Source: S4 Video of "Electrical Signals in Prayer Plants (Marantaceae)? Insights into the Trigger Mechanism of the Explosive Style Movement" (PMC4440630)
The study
In prayer plant flowers the style is held under a hooded staminode (a hood with a basal plate and a trigger appendage) and curls up rapidly after a pollinator's touch. The authors manipulate dissected flowers of two species and record extracellular voltage, asking whether release is electrophysiological or mechanical.

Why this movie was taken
It belongs to the trigger inhibition experiment. A Goeppertia bachemiana flower was narcotised with chloroform steam (dipped for 1 s into a bottle containing chloroform). The style and hooded staminode are fixed in a chamber and manipulated with a thin glass tube, which is used to deflect the trigger appendage and to remove the hood. The round field is the dissecting microscope view, in natural colour without markers. A strip at the top, present in the last frame but not the first, shows the chart recorder pen on graph paper, tracing the voltage from a microelectrode in the style. No clock or scale bar is visible; frame interval and trace direction are not stated.

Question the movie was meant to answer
How do the style and the recorded voltage behave during each manipulation of a narcotised flower?

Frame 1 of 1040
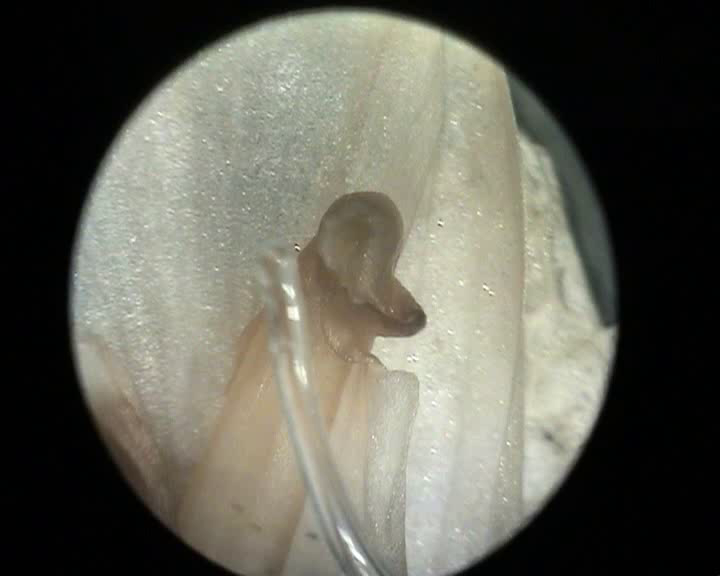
The system is a one-shot pollination device made of two organs: a style, and the hooded staminode that holds it under tension. In other Marantaceae work, a pollinator pushes the trigger appendage, the hood loses its grip, and the style curls in a fraction of a second, scraping incoming pollen into its stigma and leaving its own pollen on the visitor. The movement cannot be reset.

What remains open is whether touch starts an electrical signal that makes the style's cells move, or simply unlocks stress already stored in its turgid, stretched tissue. Chloroform suppresses excitability in other touch-sensitive plants, so deflecting the trigger tests whether the touch response survives, while removing the hood tests whether the style can still bend once freed. One caution is that chloroform can also damage membranes and lower turgor, so a failure to move would not by itself prove electrical control.

At present the device appears unreleased. The rounded, translucent hood still encloses the style head among the petal-like tissues, and no style has swung clear. The dark-tipped projection beside the hood is probably the trigger appendage. The glass tube lies close to the hood's other side, with no evident deflection yet. The voltage trace is not in view, so the electrical state is unknown.

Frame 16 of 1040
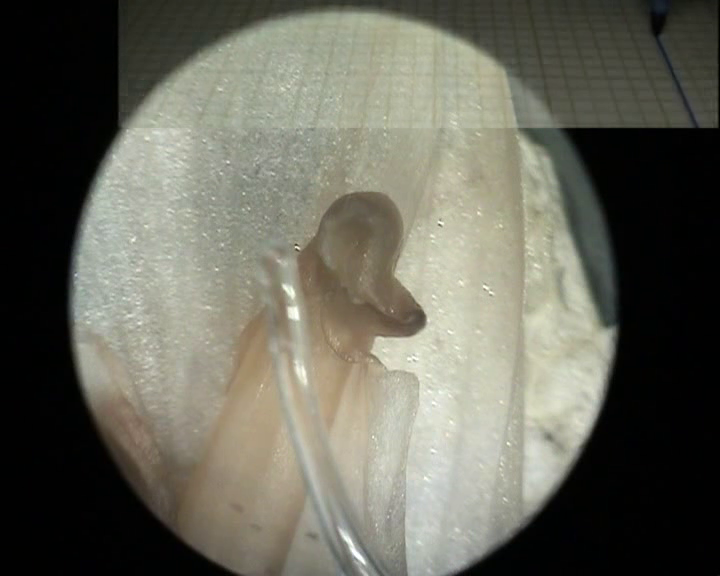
The flower is still set and at rest: the hood, the style it encloses and the trigger appendage hold the same posture, and the glass tube has not moved against them. The narcotised style is therefore not releasing on its own, and the restraint still holds before any test of the trigger.

The new information is electrical. The voltage record fades into view, and the short stretch behind the pen is a smooth line with no spike or step. Its slant may largely reflect the oblique view of the paper, so I would not read it as a drift in potential. An extracellular electrode in the style reports the summed activity of many cells, so this stretch gives no sign of a large, synchronised depolarisation. It probably serves as the baseline for the coming manipulation. It does not yet show that chloroform has blocked excitability, because an untouched, unnarcotised style could be just as quiet.

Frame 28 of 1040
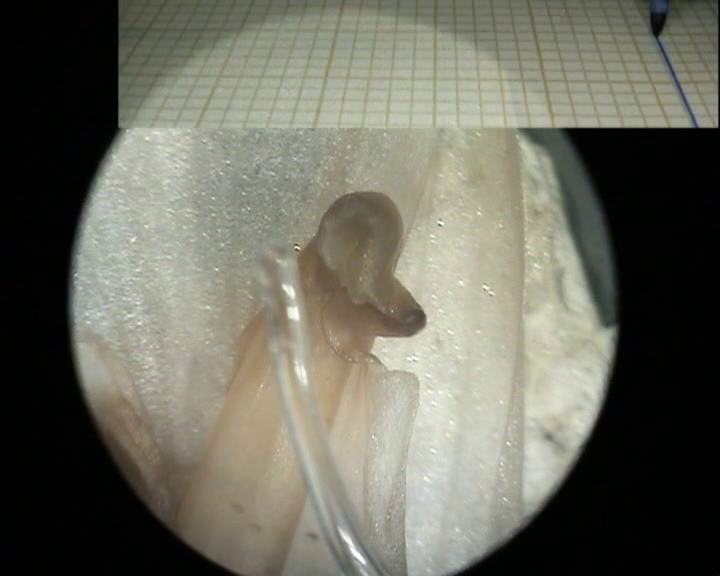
The flower stays set and untouched: the hood still holds the style, the trigger appendage keeps its angle, and the glass tube has not moved against either. The style's stored stress, if chloroform has left it intact, is therefore still balanced by the hood's restraint.

The style's voltage also looks steady. With the paper now clearly visible, the trace runs nearly parallel to the neighbouring grid lines, and the pen has not shifted sideways. This supports the earlier suspicion that the slant comes from the oblique view rather than from a drifting potential. A flat baseline means that a deflection during the coming touch could be recognised, although electrode displacement or a change in tissue contact could also produce one. Nothing has yet tested the trigger, so this quiet cannot separate blocked excitability from ordinary rest.

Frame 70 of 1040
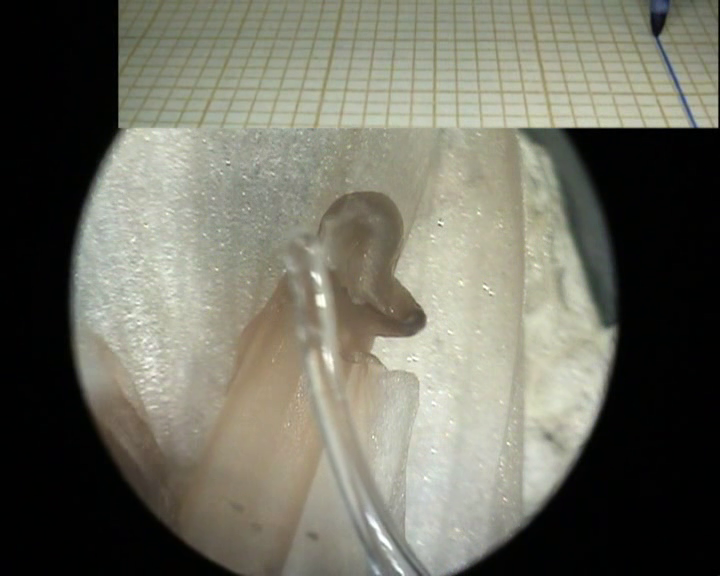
The narcotised flower remains set while the glass tube begins its approach. The tube was still at first, then moved steadily across the flank of the staminode until its tip overlapped the hood's edge. The hood keeps its outline and the probable trigger appendage its angle, so nothing shows that force has reached the restraint or that the style has begun to curl. Overlap in this view is not proof of contact, because the tube may be passing above the tissue.

The style's voltage also stays flat through the approach, with no sideways step of the pen. This suggests that moving the tube nearby does not itself disturb the recording, which will help in interpreting any deflection during real contact. If the tube is already brushing the hood, the touch is probably too slight to displace the trigger, so neither the mechanical release nor the effect of chloroform on excitability has yet been tested.

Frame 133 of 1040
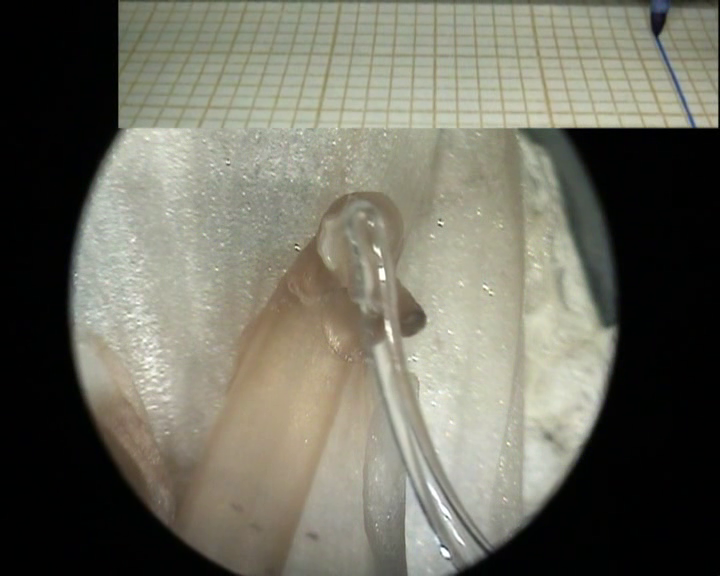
The narcotised device stays locked as the glass tube slides across the hood's face toward the base of the probable trigger appendage. The dark-tipped appendage has kept its position and angle, and the hood's rim holds its outline where it can be seen clear of the tube. The trigger has therefore not been measurably deflected, and the style shows no sign of curling. The altered look of the hood under the tube is probably refraction through the glass rather than tissue deformation. The rounded tissue edge below the hood was simply uncovered as the tube moved off it.

The style's voltage remains flat, with no sideways step in the newest stretch, next to the pen, as the paper creeps away from it. Either the tube is passing above the staminode, or any contact is too light to load the restraint or evoke a detectable signal. Since the decisive push has not visibly come, this silence still cannot be credited to chloroform.

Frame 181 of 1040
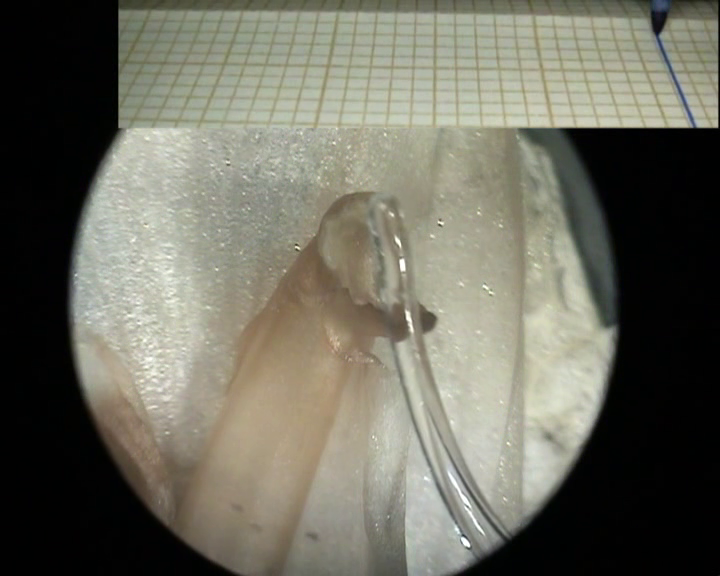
The trigger appendage now appears to be giving way under the glass tube, yet the style has not released. The appendage's dark tip, visible beyond the glass and so not explained by refraction, shifts gradually outward, away from the hood, while the tube slides the same way. This suggests real contact and the first small deflection, though its force cannot be judged from this view. The hood's visible rim keeps its position, and no style has swung free.

The style's voltage shows no spike or sideways step. The pen does creep very slightly sideways during the deflection, but it rises at the same time, so the chart paper is probably lifting beneath it and I would not call this a potential change. The movement may still be below the release threshold, or in a direction that does not unlock the hood. Chloroform may instead have blocked a touch signal, or lowered turgor and so reduced the stress available for bending. Seeing no response to such a slow, slight deflection cannot separate these, and a stronger push or hood removal would be more telling.

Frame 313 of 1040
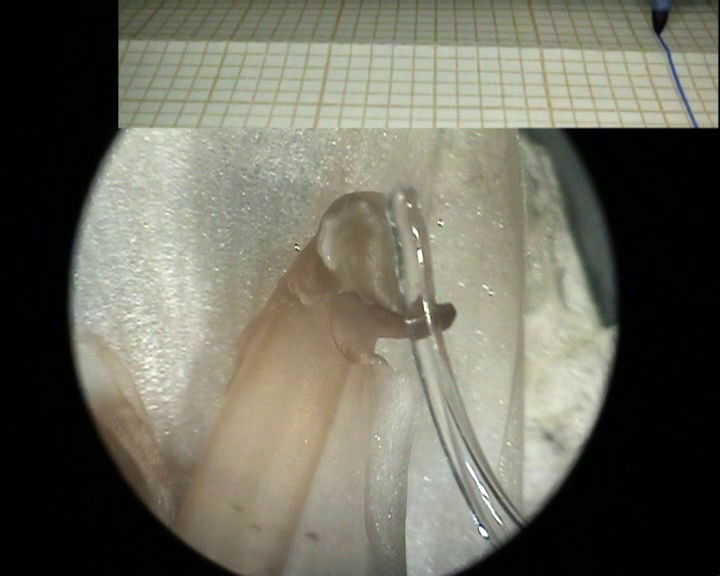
The trigger appendage of the narcotised flower is now clearly deflected, and the style still does not release. The appendage swings outward with the glass tube early in the interval and is then held there. The tissue at its base shifts too, losing its bright wrinkled edge, so the load reaches the basal region. The hood keeps its overall position and no style springs out, making earlier doubts about contact less likely.

Failure during a sustained push fits a chloroform-blocked touch response, but also lost turgor or a push too weak, or in the wrong direction, to unlock the hood. Only freeing the style can show whether it still stores usable stress.

The voltage trace shows no spike as the appendage moves. The pen's slight sideways creep continues with the push and nearly stops once the appendage is held, but the pen is also riding higher, so lifting paper is as good an explanation as a very small potential change. A small bend in the trace appears later, during the hold, and coincides with the boundary between lit and shaded paper passing the pen. A paper fold explains that bend well, so I would not call either feature a touch signal.

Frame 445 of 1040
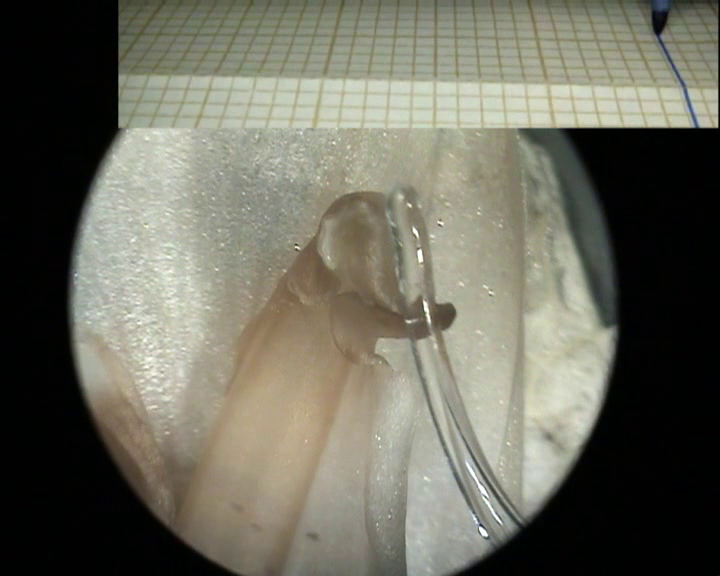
The narcotised flower stays locked under a maintained trigger deflection. The appendage is still bent outward against the glass tube, the hood keeps its outline, and no style emerges. No delayed release has therefore followed the push, nor has the restraint visibly crept or slipped under the load. Because the load is held rather than increased, this extends the earlier failure without separating a blocked touch response from lost turgor or an ineffective push. The style's remaining stress is still hidden until the hood comes off.

The style's voltage also stays quiet: the newest trace is straight, and the pen holds its sideways position. The earlier bend has travelled with the paper and remains exactly at the boundary between shaded and lit paper, which favours a fold over a potential change. The electrode thus shows no obvious late or slow response to the sustained deflection, though a signal too small or too local would escape it.

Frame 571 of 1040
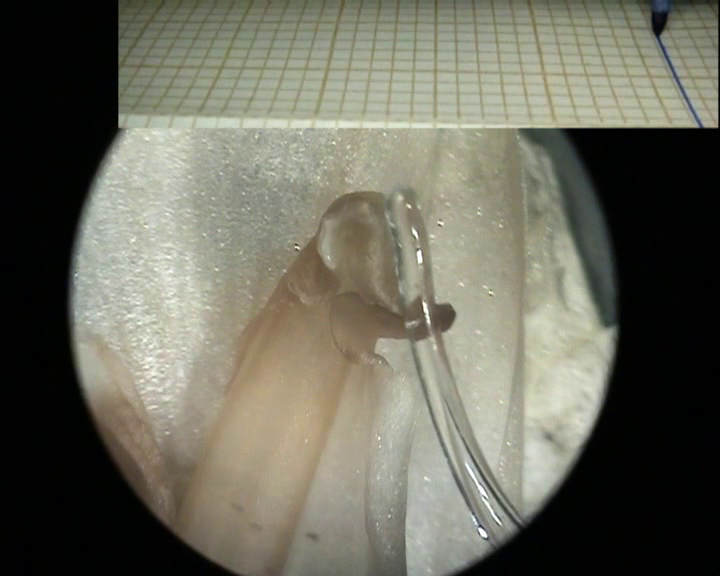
The narcotised flower did not visibly change: the style stays confined, the hood keeps its outline, and the trigger appendage remains bent against a stationary glass tube. The latch between hood and style therefore tolerates this prolonged, constant deflection without visible slip.

The style's voltage is equally quiet, with a straight new trace and no sideways step of the pen. The earlier bend has ridden along with the lit-paper boundary almost out of view and nothing like it has followed, so a passing paper fold remains the better explanation.

This long silence adds less than it seems to. In other touch-sensitive plants, mechanosensory cells respond mainly while they are being deformed, and adapt to a steady load. Even an excitable style might therefore be silent during this hold, so the more informative moment was the earlier push. Whether the style still stores usable stress remains untested until it is freed.

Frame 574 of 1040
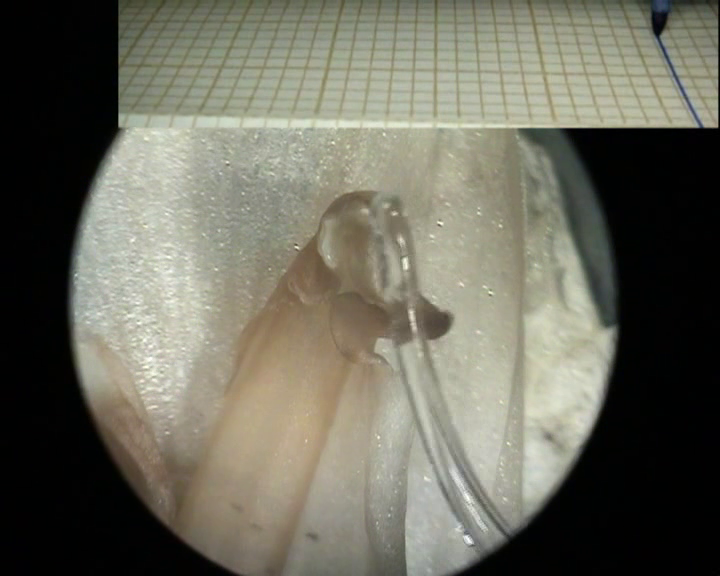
The trigger appendage stays bent outward although the glass tube has slipped quickly back toward the hood, so the push is now shifting or easing rather than being steadily held. The appendage does not follow the tube. Its dark tip remains almost in place, but the narrow upturned part gives way to a broader outline, as if the appendage had rolled about its long axis when the tube slid along it. An elastic, turgid appendage might be expected to spring back once unloaded, so either the tube still presses it from a new point or its tissue recovers slowly, perhaps because chloroform has reduced turgor.

The style remains locked beneath an unchanged hood, so this abrupt change of load has not released it. Its voltage shows no sideways step at the pen so far. The tube and appendage are smeared by motion while the surrounding tissue stays still, so this is a real, fast slip rather than a cut in the recording. A voltage response lagging the slip by even a frame or two could not yet be seen.

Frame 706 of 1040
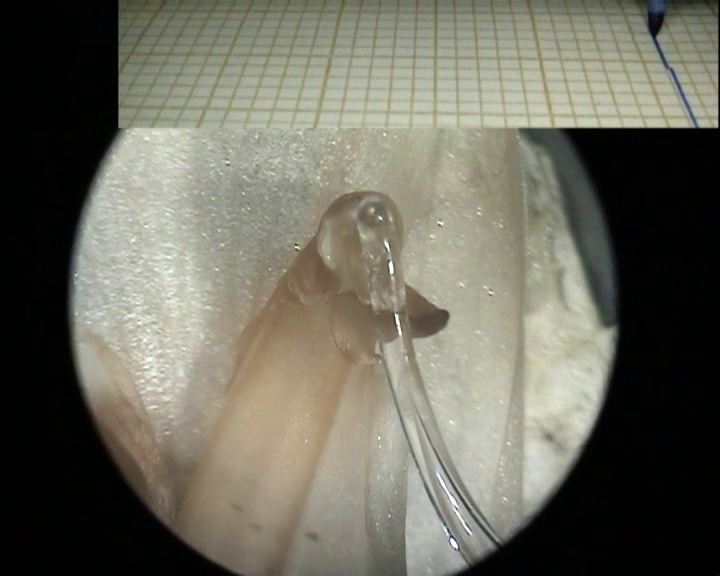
The narcotised style remains locked after the glass tube slides farther back over the hood and then rests there. The trigger appendage does not follow the tube, and its tip recovers only a small part of its outward displacement. Either the tube still loads it where the two overlap near its base, or the bend has set, perhaps because the tissue is yielding or has lost turgor. The tip looks sharp again, but the appendage keeps the broader outline it took during the slip. The suspected roll was therefore real, and not just blur.

The style's voltage record now contains a small sideways step, drawn right after the fast slip rather than during the slower slide that follows. Afterwards the pen stays at its slightly shifted level and the trace runs straight. No lit-paper boundary explains it this time, but it lacks the large excursion and return of a typical action potential. Slight electrode displacement or changed tissue contact is the likeliest cause, though a small sustained potential change is possible. No style movement accompanies it, so it gives no evidence of an electrical release signal.

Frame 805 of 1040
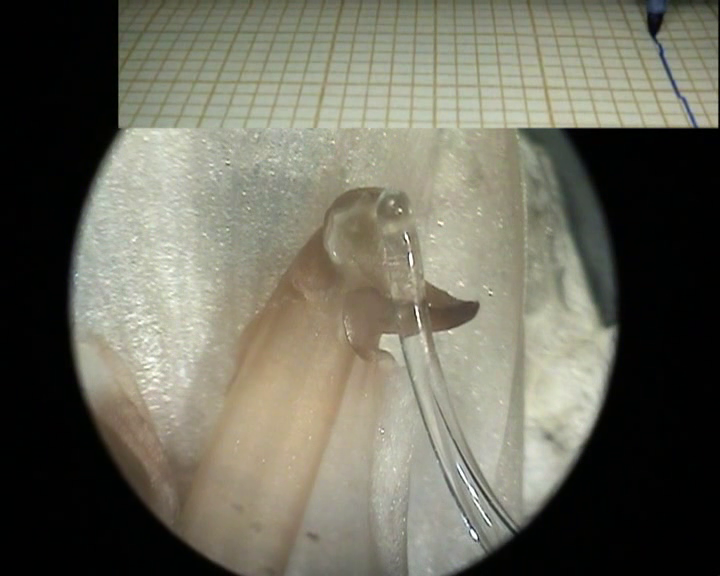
The narcotised flower is now being strained at the base of its restraint, and the style still stays confined. After a pause, the glass tube moves slowly outward and the appendage travels with it, so its tip ends well beyond the earlier bent position. The rounded tissue at the appendage's base moves about two-thirds as far, whereas it hardly moved while the earlier deflection was held. The hood's far rim stays almost in place and the column beneath the hood, probably largely the style itself, hardly shifts. The pull is therefore drawing the base of the staminode aside rather than bending the appendage alone, perhaps as the start of prising the hood off.

This coupled movement weakens my earlier idea that the bend had simply set: the tube probably still grips or loads the tissue. If the style retains elastic stress, the hood is still holding it; lost turgor remains possible.

The style's voltage was quiet during the pause. It then shifts slightly back toward its older level as the tube starts to move, returns partway through the pull, and creeps a little further that way near the end. This low hump follows the handling of the tissue, so electrode displacement or altered contact is its likeliest cause, though a small potential change is possible. There is no large spike, and no curling accompanies it.

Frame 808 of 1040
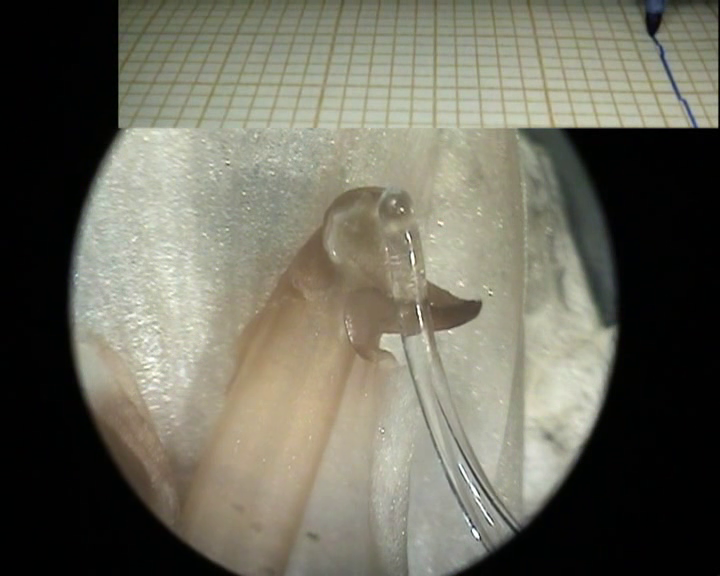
The narcotised flower is still yielding slowly to the same outward pull, and the style stays confined. The trigger appendage and the rounded tissue at its base advance slightly with the glass tube, while the hood's far rim and the column beneath it hardly move. This tissue is therefore deforming gradually and staying coherent: nothing has visibly torn or snapped free, as might be expected if the latch between hood and style had given way.

The style's voltage edges further in the same direction as its recent creep. The shift is small, but the pen was so steady during the earlier pause that it is well outside recording jitter. Its timing with the pull fits electrode displacement or altered tissue contact, although a small potential change from strained cells is possible. It comes before any release, yet it is no larger than the changes that earlier handling produced without one. It therefore does not point to an electrical release signal.

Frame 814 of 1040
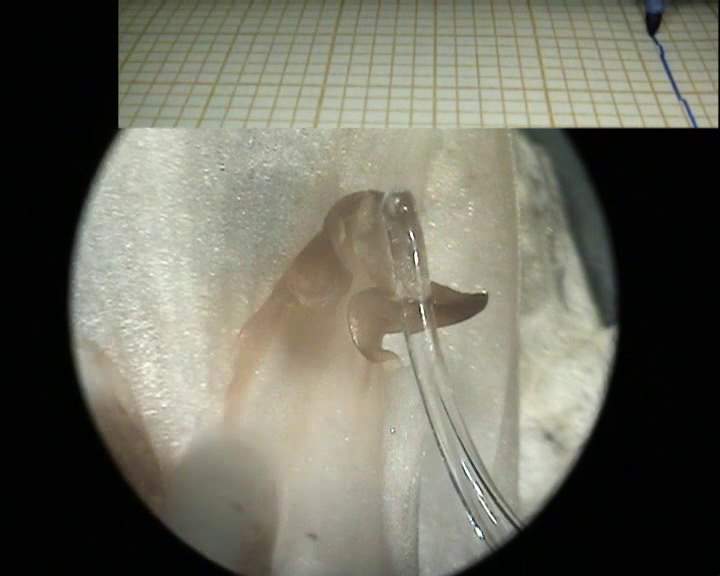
The narcotised style has released: it springs out from under the hood and curls within a few frames of the sustained outward pull. The bright-rimmed head leaves the hood, a blurred pale shape sweeps down the column, and a rounded, out-of-focus body then stays low in front of the tissue, probably the curled style bent toward the lens. The column itself vanishes from beneath the hood, confirming that it was largely the style. The hood and appendage move only slightly farther with the tube.

The style therefore kept usable elastic stress after chloroform, which makes severe turgor loss a poor explanation for the earlier failures. Most likely, displacing the hood finally removed its restraint and let stored tension drive the bend, without needing a touch signal, although stimulation by the strong pull is not excluded.

The style's voltage shows no large excursion before or during the swing. The small creep that accompanied the pull stops, and the pen then holds still while the style springs. No spike announces the release at the resolution of this recorder, but a brief signal could be smoothed by the pen and a delayed one may still be to come.

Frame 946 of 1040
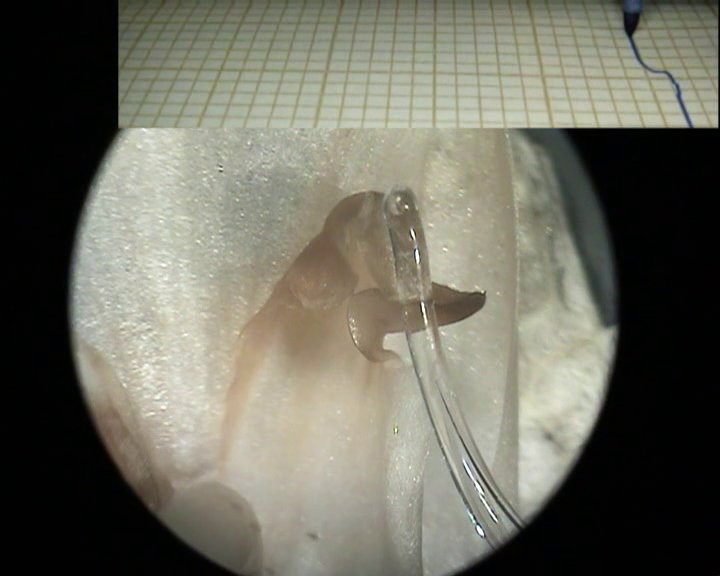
The style has finished its one-shot movement. After the fast release, the rounded body, probably the curled style, settles slightly farther toward the flower's base and comes into sharper focus. Most of this takes a few frames, with a faint creep afterwards, and then it stays still. The hood and the bent trigger appendage remain where the tube holds them. The style does not uncurl, as expected once its stored elastic stress is spent.

The style's voltage now makes its largest excursion. The pen jumps sideways at the very start of the interval, just after the swing, and this jump makes up more than half of the total shift. It then drifts more slowly in the same direction while the style settles, and levels off at about the time the settling ends, without returning. The shift appears after the style has already swung, so it looks like a consequence of bending rather than its trigger, although pen lag and the joining of two separate pictures limit that timing.

Its sustained form does not resemble a typical action potential. Displacement of the electrode by the curling style is a likely cause, and the shared settling fits it, but rapid cell deformation and water movement could also shift the potential. Chloroform prevented neither the bend nor this shift.

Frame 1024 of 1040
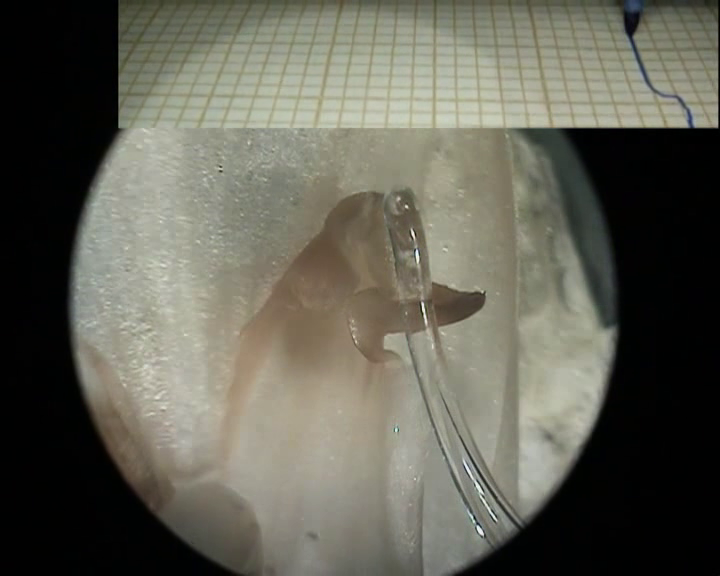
The narcotised style is now at rest in its spent state. The rounded body that is probably its curled part neither uncurls nor curls further, and the hood and bent trigger appendage stay where the glass tube holds them. The bend therefore shows no visible elastic recoil or recovery.

The style's voltage also stays at its new level: the newest trace runs straight, roughly along the paper grid, while the post-release step moves away from the pen. This absence of return strengthens the case for a lasting change, such as a displaced electrode or altered tissue contact, over a brief action potential. Without a time scale, a slow recovery remains possible.

Overall, the sequence favours mechanical release of stored tension: the style sprang free only when the strong pull displaced its restraint, with no recognisable preceding spike. The movie alone does not show that chloroform had abolished excitability, so an electrical contribution is made less likely rather than excluded.

